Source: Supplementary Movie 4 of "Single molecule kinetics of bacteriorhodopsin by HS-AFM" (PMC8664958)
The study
The authors couple a green (520 nm) activating laser to a high-speed atomic force microscope (HS-AFM) and follow conformational changes of bacteriorhodopsin, a light-driven proton pump that forms trimers packed in a lattice in native purple membranes from Halobacterium salinarum.

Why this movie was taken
It is the two-dimensional imaging of the wild-type protein, done alongside movies of the slow-cycling D96N mutant. The cytoplasmic surface of a membrane adsorbed on mica is scanned in buffer at room temperature, without labels, during two light periods. Left: HS-AFM topography (colour shows surface height). Middle: standard deviation map over two consecutive frames. Right: overlay of two consecutive frames, t in green and t+1 in magenta; grey means no difference. The bar below is black for dark and green for light. 4 frames per second, 0 to 66.75 s by the printed clock; acquired at 50 nm per 300 pixels; scale bar 10 nm.

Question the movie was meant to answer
Does the cytoplasmic surface, or its frame-to-frame variability, differ between dark and light, and can individual molecules be followed at this imaging rate?

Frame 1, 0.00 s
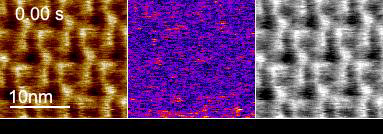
The wild-type bacteriorhodopsin molecules are in the dark, packed as trimers in the purple membrane lattice, with their cytoplasmic side facing the tip. Each monomer is a bundle of seven helices around a retinal bound to a lysine. From other work, a green photon isomerizes the retinal from all-trans to 13-cis, the Schiff base gives its proton to D85, and a proton leaves on the extracellular side. Helices E and F then move outward on the cytoplasmic side, D96 reprotonates the Schiff base, and D96 is itself refilled from the cytoplasm. The thermal cycle takes about 10 ms in wild type, against seconds in D96N, so one 250 ms frame could span several turnovers. The experiment asks whether such brief opening leaves a trace in height or variability.

The bar marks darkness, and the protruding surfaces, probably dominated by the E-F loops, repeat in order around deeper gaps that are probably lipid-filled. The overlay shows no difference only because this first frame has no predecessor, so it says nothing yet about stability. Variability is low and scattered in short streaks along scan lines, slightly denser at the lower edge, without following the trimers; that looks like tip or scan noise rather than protein motion. This is the resting baseline.

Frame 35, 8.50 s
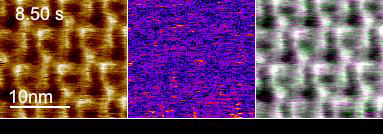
The bacteriorhodopsin molecules remain in their resting dark state, and the lattice does not visibly change over these 8.5 s. With the bar still dark, the same protrusions and gaps persist, and no trimer rotates, leaves or changes shape in a lasting way. From other work, tight protein-lipid packing holds purple membrane trimers almost immobile, so position alone can identify a molecule over time.

The overlay now carries faint fringes at the edges of protrusions and gaps. They change from frame to frame, and averaged over the interval the fluctuation is largest on the tall protrusions of every trimer alike, so it probably combines slight scan shifts, tip noise and thermal motion of the flexible E-F loops, which is too fast to resolve here. The grooves beside the protrusions stay low throughout. Variability is likewise low and streaky, with brief patches, mostly near the lower lateral corner. This is the true dark baseline that a light response must exceed.

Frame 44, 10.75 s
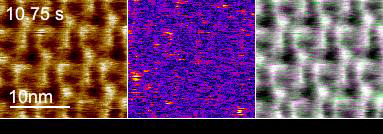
The bacteriorhodopsin molecules are still resting in the dark, and the lattice does not visibly respond over these 2.25 s: every trimer keeps its place and shape, and the grooves beside the protrusions stay low in the topography up to and including 10.75 s. The overlay fringes remain weak and shift between frames, so no monomer has taken up a new conformation.

The variability map does flare in a few spots at 10.75 s, strongest at the lateral margin, but these should not be read as dark motion. Each map spans its own frame and the next two, so this one already contains two frames taken with the laser on, while the map at 10.50 s, with a single lit frame, is still quiet. Only the small spot at the lower lateral corner, which also appeared earlier in the dark, is a recurrent dark feature, and a loop yielding under the tip or unstable contact at the scan edge could explain it. Dark baseline noise therefore remains low, sparse and largely streak-like.

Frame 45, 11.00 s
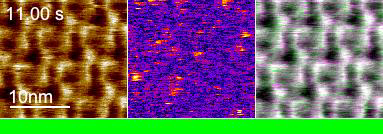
The bacteriorhodopsin molecules now receive green light, as the bar has just switched, and are probably starting to pump. In this first illuminated topography the trimers keep their positions and outlines, and the grooves between protrusions are still mostly low, so there is no collective step.

The variability map is nevertheless clearly busier, with many small flares across the field. Because it spans this frame and the next two, it reports the first half second of light, and it exceeds nearly everything seen in the dark before the switch. The flares are patches of 1-2 nm at particular places beside protrusions rather than full scan-line streaks, which points to single molecules shifting for a moment. If the scan had about 300 lines, the tip would cross a monomer in roughly 15 ms, comparable to one opening. A molecule that opens as the tip passes would then be drawn as a local displaced patch, while molecules that stay closed look unchanged. The onset is therefore a rise in local fluctuation, not a new shape of the whole surface.

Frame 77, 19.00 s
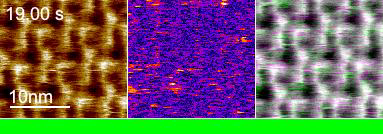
Under continuous green light the bacteriorhodopsin molecules flicker individually while the lattice stays fixed: the trimers keep their places and gaps, yet height differences between successive frames run about 1.4 times the dark level throughout 11.25-18.75 s. Variability rises at once with the light and stays up, varying from frame to frame; its apparent thinning at 19.00 s comes partly from that map including two frames after the light.

The flicker returns to equivalent sites, a groove next to a protrusion in each trimer. These grooves are low in every dark frame so far but fill in about a quarter of lit frames, a different set each time. One near the middle is low at 15.00 s, strongly filled at 15.50 s, low at 16.25 s and filled again at 16.50 and 18.00 s. On average, as a groove fills, the neighbouring protrusion drops, so material shifts sideways by about 1 nm. This fits the cytoplasmic ends of helices E and F with their loop swinging out during the photocycle; known structures place the light-driven change there, mainly at the cytoplasmic end of helix F and the E-F loop (PMC2685002). Tip noise alone would not favour equivalent sites.

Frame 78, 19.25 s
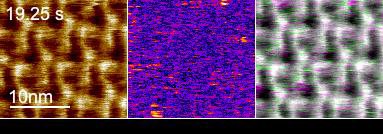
The bacteriorhodopsin molecules have just lost their green light, as the bar turns dark, and their local flicker is dying away rather than stopping within one frame. The trimers and gaps keep their layout, and no set of protrusions rises or sinks together, as expected if single molecules had been opening out of step.

Most grooves that were filling under light are back at their dark height: one near the middle, filled at 19.00 s, is open now. Overlay fringes there and along other gap edges reverse sign between the two frames, because both overlays share the 19.00 s frame, so the surface departed for that one frame and returned. A groove near the upper margin is still filled at 19.25 s. Flares near the lateral margin and the lower edge also remain in this map, which reaches half a second ahead and so reports changes up to 19.75 s. Those last events are late for a cycle of about 10 ms; the bar may be accurate only to a frame or two, or a few molecules may have closed slowly.

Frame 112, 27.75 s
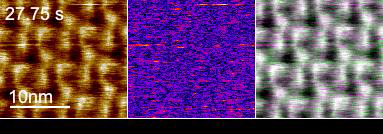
In darkness, the bacteriorhodopsin molecules are presumably back in their resting state, and their cytoplasmic surface has become quieter without changing its layout. The trimers and gaps persist, the flares of 19.25 s are gone by 20.00 s, and frame-to-frame differences return to the level of the first dark period. The grooves that filled repeatedly under light now stay low in every frame. Because the activity stopped within about half a second of the light and the lattice, tip contrast and baseline noise are otherwise unchanged, the site-specific flicker most likely came from photocycling molecules, rather than from a drift in tip condition.

One protrusion near the lower lateral margin looks lower at 25.00 s, where a local variability patch and overlay fringe coincide, and it is prominent again by 27.75 s. Without light, this is probably a flexible loop shifting or yielding to the tip, so not every resolved single-molecule change means photocycling. The long, one-line streaks at 27.75 s cross several molecules and are tip or feedback disturbances.

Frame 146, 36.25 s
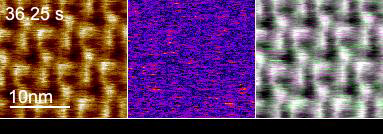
The bacteriorhodopsin molecules stay in their dark resting state, and the lattice shows no lasting change over these 8.5 s. With the bar dark throughout, the trimers and the gaps between them keep their places, and none of the grooves that filled under light does so now, as expected for molecules with no photons to drive their cycle.

The surface is not perfectly silent. Weak variability spots appear near the lower lateral margin, as at 30.50 s, around where a protrusion dipped at 25.00 s; a locally flexible loop, perhaps E-F, could yield there, although an edge-related scan effect is also possible. Around 34.25-34.75 s, brighter flares line up across several molecules on nearly the same scan lines and are gone by 36.25 s, which points to a brief tip or feedback disturbance. These dark events are far fewer than under light, follow scan lines or one margin, and do not recur at equivalent places in different trimers, so they set a useful control: tip noise looks different from the light-period flicker.

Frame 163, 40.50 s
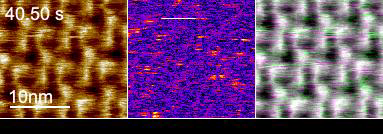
The bacteriorhodopsin molecules are marked as still dark, yet their cytoplasmic surface begins to flicker just before the second light period is drawn. Variability stays low until about 39.50 s, when one-line streaks cross the upper part of the field, and local flares strengthen in the maps from 40.00 to 40.50 s. The trimers and the gaps between them keep their places, so neither the packing nor any lasting molecular shape has changed.

Two things are mixed here. The streaks, including a saturated one several nanometres long, span more than a monomer and are tip or feedback events. The maps also reach two frames ahead, so the one at 40.50 s contains two lit frames. But the topography itself shows one lateral groove filled at 40.25 s and another at 40.50 s, the kind of excursion seen under light and absent through the preceding 20 s of darkness. Either light reached the membrane up to half a second before the bar changes, or these two are rare dark excursions aided by poor tip contact. The bar is therefore not a trustworthy time zero at the level of single frames.

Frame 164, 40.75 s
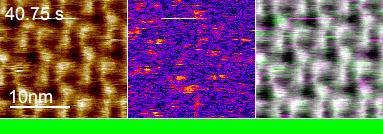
The bacteriorhodopsin molecules receive green light for the second time and are probably photocycling again, but their cytoplasmic surface shows no synchronous step. The trimers and gaps keep their layout, and none of the grooves that filled in the first light period is strongly filled in this particular frame, as expected if molecules open one at a time and only briefly.

Variability is high over the field, and because the map spans this frame and the next two it is now wholly a lit measurement. A new patch roughly 2 nm wide, close to monomer size, appears below the middle of the field, where a molecule may have shifted as the tip passed. The long one-line streak in the topography is a tip or feedback disturbance; it already appeared in the two preceding maps because those looked ahead to this frame. As at the first switch, what the light brings is more local fluctuation, here on top of a rise that began up to half a second before the bar changed.

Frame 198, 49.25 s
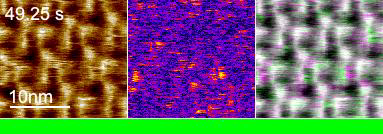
Under continuous green light the bacteriorhodopsin molecules again flicker one by one, and no collective opened state builds up. The trimers keep their places, while variability stays above its dark level from 41.00 s on: it is patchy at 42.25 s, weaker at 45.00 s, though still above quiet darkness, and clustered again by 46.50 s. About one in four or five of the watched grooves is filled in any lit frame, so lulls are expected when few molecules happen to be open as the tip passes.

The flares return to the same kind of site, one lattice repeat apart in offset rows like those of the trimers, and these are the grooves that filled in the first light period. They are equivalent parts of different trimers, most likely the cytoplasmic ends of helices E and F with their loop, displaced on opening. Steep edges alone do not explain this, since the same edges were calm in the dark. A groove near the middle is filled at 42.25 s and open at 43.50 s, and two others fill together at 49.25 s while their neighbours are low. Each visit usually lasts a single frame, so the displaced state lives for less than about 250 ms.

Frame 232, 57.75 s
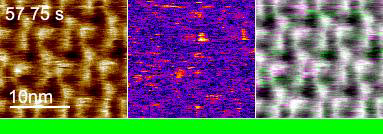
Under continuous green light the bacteriorhodopsin molecules are probably turning over repeatedly, and what stands out is reversible flicker at single sites, with no shift of the whole lattice. One groove on the far side of the lower row is filled at 49.25 s, lower at 50.75 and 52.00 s, filled at 53.50 s and again at 57.00 s, with open frames between. The 53.50 s episode is partly suspect, because a saturated tip or feedback streak crosses just below it. Its neighbours keep their own time: a groove in the upper row fills strongly at 55.00 s, and the one near the middle of the lower row fills at 57.75 s.

These sites lie about one lattice repeat apart and are not tied to one another, which fits equivalent protomers in different trimers opening independently. Being filled in one frame does not raise the chance of being filled in the next, so the molecule has closed, and perhaps reopened, within 250 ms. A displacement lasting 10 ms or more can fill a groove over the lines the tip needs to cross it, so a single turnover could produce one such patch. In the companion line-scan movie of wild type (Supplementary Movie 5), similar shifts under light last from about ten to more than a hundred milliseconds.

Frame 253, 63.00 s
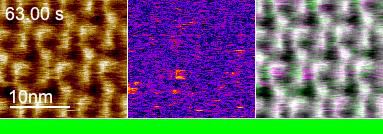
The bacteriorhodopsin molecules are probably still photocycling, and against a stable lattice the clearest activity is local flicker at equivalent sites in neighbouring trimers. A groove in the upper row is at its fullest at 58.00 s and low at 58.50 s. In the lower row, two grooves one repeat apart take turns: the one near the lateral margin fills at 62.25 and 62.75 s, the one near the middle at 62.50 and 63.00 s. Protrusions vary too. One near the lateral margin is high at 57.75 s, broken up at 58.50 s, well formed at 60.50 s, weaker at 61.25 s and prominent again at 63.00 s, and its counterpart is not always in step.

Independent timing in molecules a few nanometres apart argues for protomers opening on their own, each after its own photon, rather than for a shared disturbance of the tip. The widespread rise at 61.25 s is different: it comes with one-sided overlay fringes, suggesting that a scan shift amplified at steep edges adds to it. The image catches a molecule only during the few milliseconds that the tip is over it, so these are samples of the cycle and do not count every turnover.

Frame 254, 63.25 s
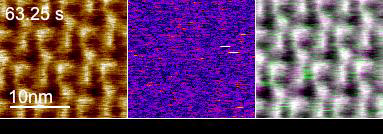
The bacteriorhodopsin molecules have just lost the green light, and their flicker stops while the lattice stays put. The groove near the middle of the lower row, strongly filled at 63.00 s, is open at 63.25 s; the overlay reports height gained there at 63.00 s and lost one frame later, and the groove was also open at 62.75 s, so the excursion was caught in one frame only. The other equivalent grooves are low as well, whereas a lit frame usually has at least one of them filled.

The reversal fits the E-F region of that protomer returning to its closed position. By itself it would prove little, because these grooves also reopen between excursions with the light on. The stronger sign is that variability has dropped to the dark level over the whole field, below any map taken wholly under light, apart from two one-line tip or feedback streaks. The map at 63.00 s flares because it spans the switch, pairing that filled groove with two dark frames. This time the surface settles within about a frame of the light going off, in keeping with a fast wild-type cycle.

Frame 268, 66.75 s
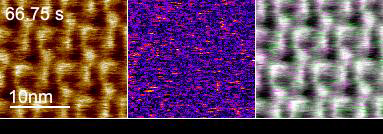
The bacteriorhodopsin molecules are back in their resting state, and their cytoplasmic surface stays calm over these 3.5 s of darkness. The trimers and gaps keep their layout, frame-to-frame differences match the two earlier dark periods, and none of the interior grooves that filled under light fills again. This third quiet period makes a chance drift in noise an unlikely explanation for the light-period flicker.

The grainier map at 66.75 s is probably not protein activity: this is the last frame, so fewer frames feed its calculation. One-line tip streaks in the maps at 63.25 and 65.00 s appear in the topography 0.5 s later, as expected if each map spans its frame and the next two.

Overall, individual molecules can be followed, and the wild-type surface does differ between dark and light. Its packing is unchanged, but under light equivalent grooves fill briefly and out of step as neighbouring protrusions drop, most likely as cytoplasmic sides open. With 250 ms between visits, each opening is caught only by chance and its duration is lost, so faster line scanning is needed for the kinetics.

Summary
Bacteriorhodopsin trimers pack with lipid into a purple membrane lattice. From other work, a green photon isomerizes retinal, a proton leaves on the extracellular side, helices E and F briefly open the cytoplasmic side, and D96 reprotonates the Schiff base. In this movie, the trimers kept their places through darkness (0–10.75 s), light (11.00–19.00 s), darkness (19.25–40.50 s), light (40.75–63.00 s) and final darkness. No collective step accompanied any switch.

What changed was local flicker. In both light periods, height differences between successive frames rose to about 1.4 times their dark level, and returned to it each time the light went off. The extra motion sat at equivalent grooves, one lattice repeat apart. Six such grooves were each filled in about 13–28% of lit frames (strongly at 15.50, 49.25, 55.00, 57.75 and 63.00 s) and stayed low in darkness, except at 19.50, 40.25 and 40.50 s, within half a second of a switch. On average, the adjacent protrusion dropped as a groove filled. This most likely shows single molecules opening on the cytoplasmic side and closing again.

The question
The movie answers yes to both parts. Variability differs clearly: more than 90% of lit frame pairs differ more than 95% of dark pairs do, and no lit pair falls below the dark median. Dark noise, as at 34.25–34.75 s, instead follows scan lines. The mean surface keeps its packing, but the grooves are on average slightly higher in light, because they are sometimes filled. Individual molecules can be followed: the same sites are identifiable from 0.00 to 66.75 s. Kinetics are not resolved. A groove filled in one frame is no more likely than usual to be filled in the next, so the displaced state lives for less than 250 ms, and openings are caught only when the tip is there. Timing at the switches is uncertain by about half a second, and each variability map looks two frames ahead.

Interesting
First, neighbouring trimers flicker out of step; at 62.25–63.00 s two grooves fill alternately. This suggests that protomers open independently, each after its own photon. Confidence is moderate. Cross-correlating heights across many protomers, within and between trimers, would test for weak cooperativity.

Second, in the companion line-scan movie of wild type (Supplementary Movie 5), shifts under light last from about ten to more than a hundred milliseconds. One opening can therefore last while the tip crosses a monomer, and a single groove-filling patch may be one turnover. Confidence is moderate. Varying light intensity should change how often grooves fill, but not how long each opening lasts.

Third, the extra motion is strongest at one site per lattice repeat, although a trimer has three protomers. Scan direction or tip shape may make one protomer's opening easier to see, or the protomers may differ. Confidence in a real difference is low. Rotating the scan direction over the same trimers would separate these, and shortening the E-F loop would test its identity.

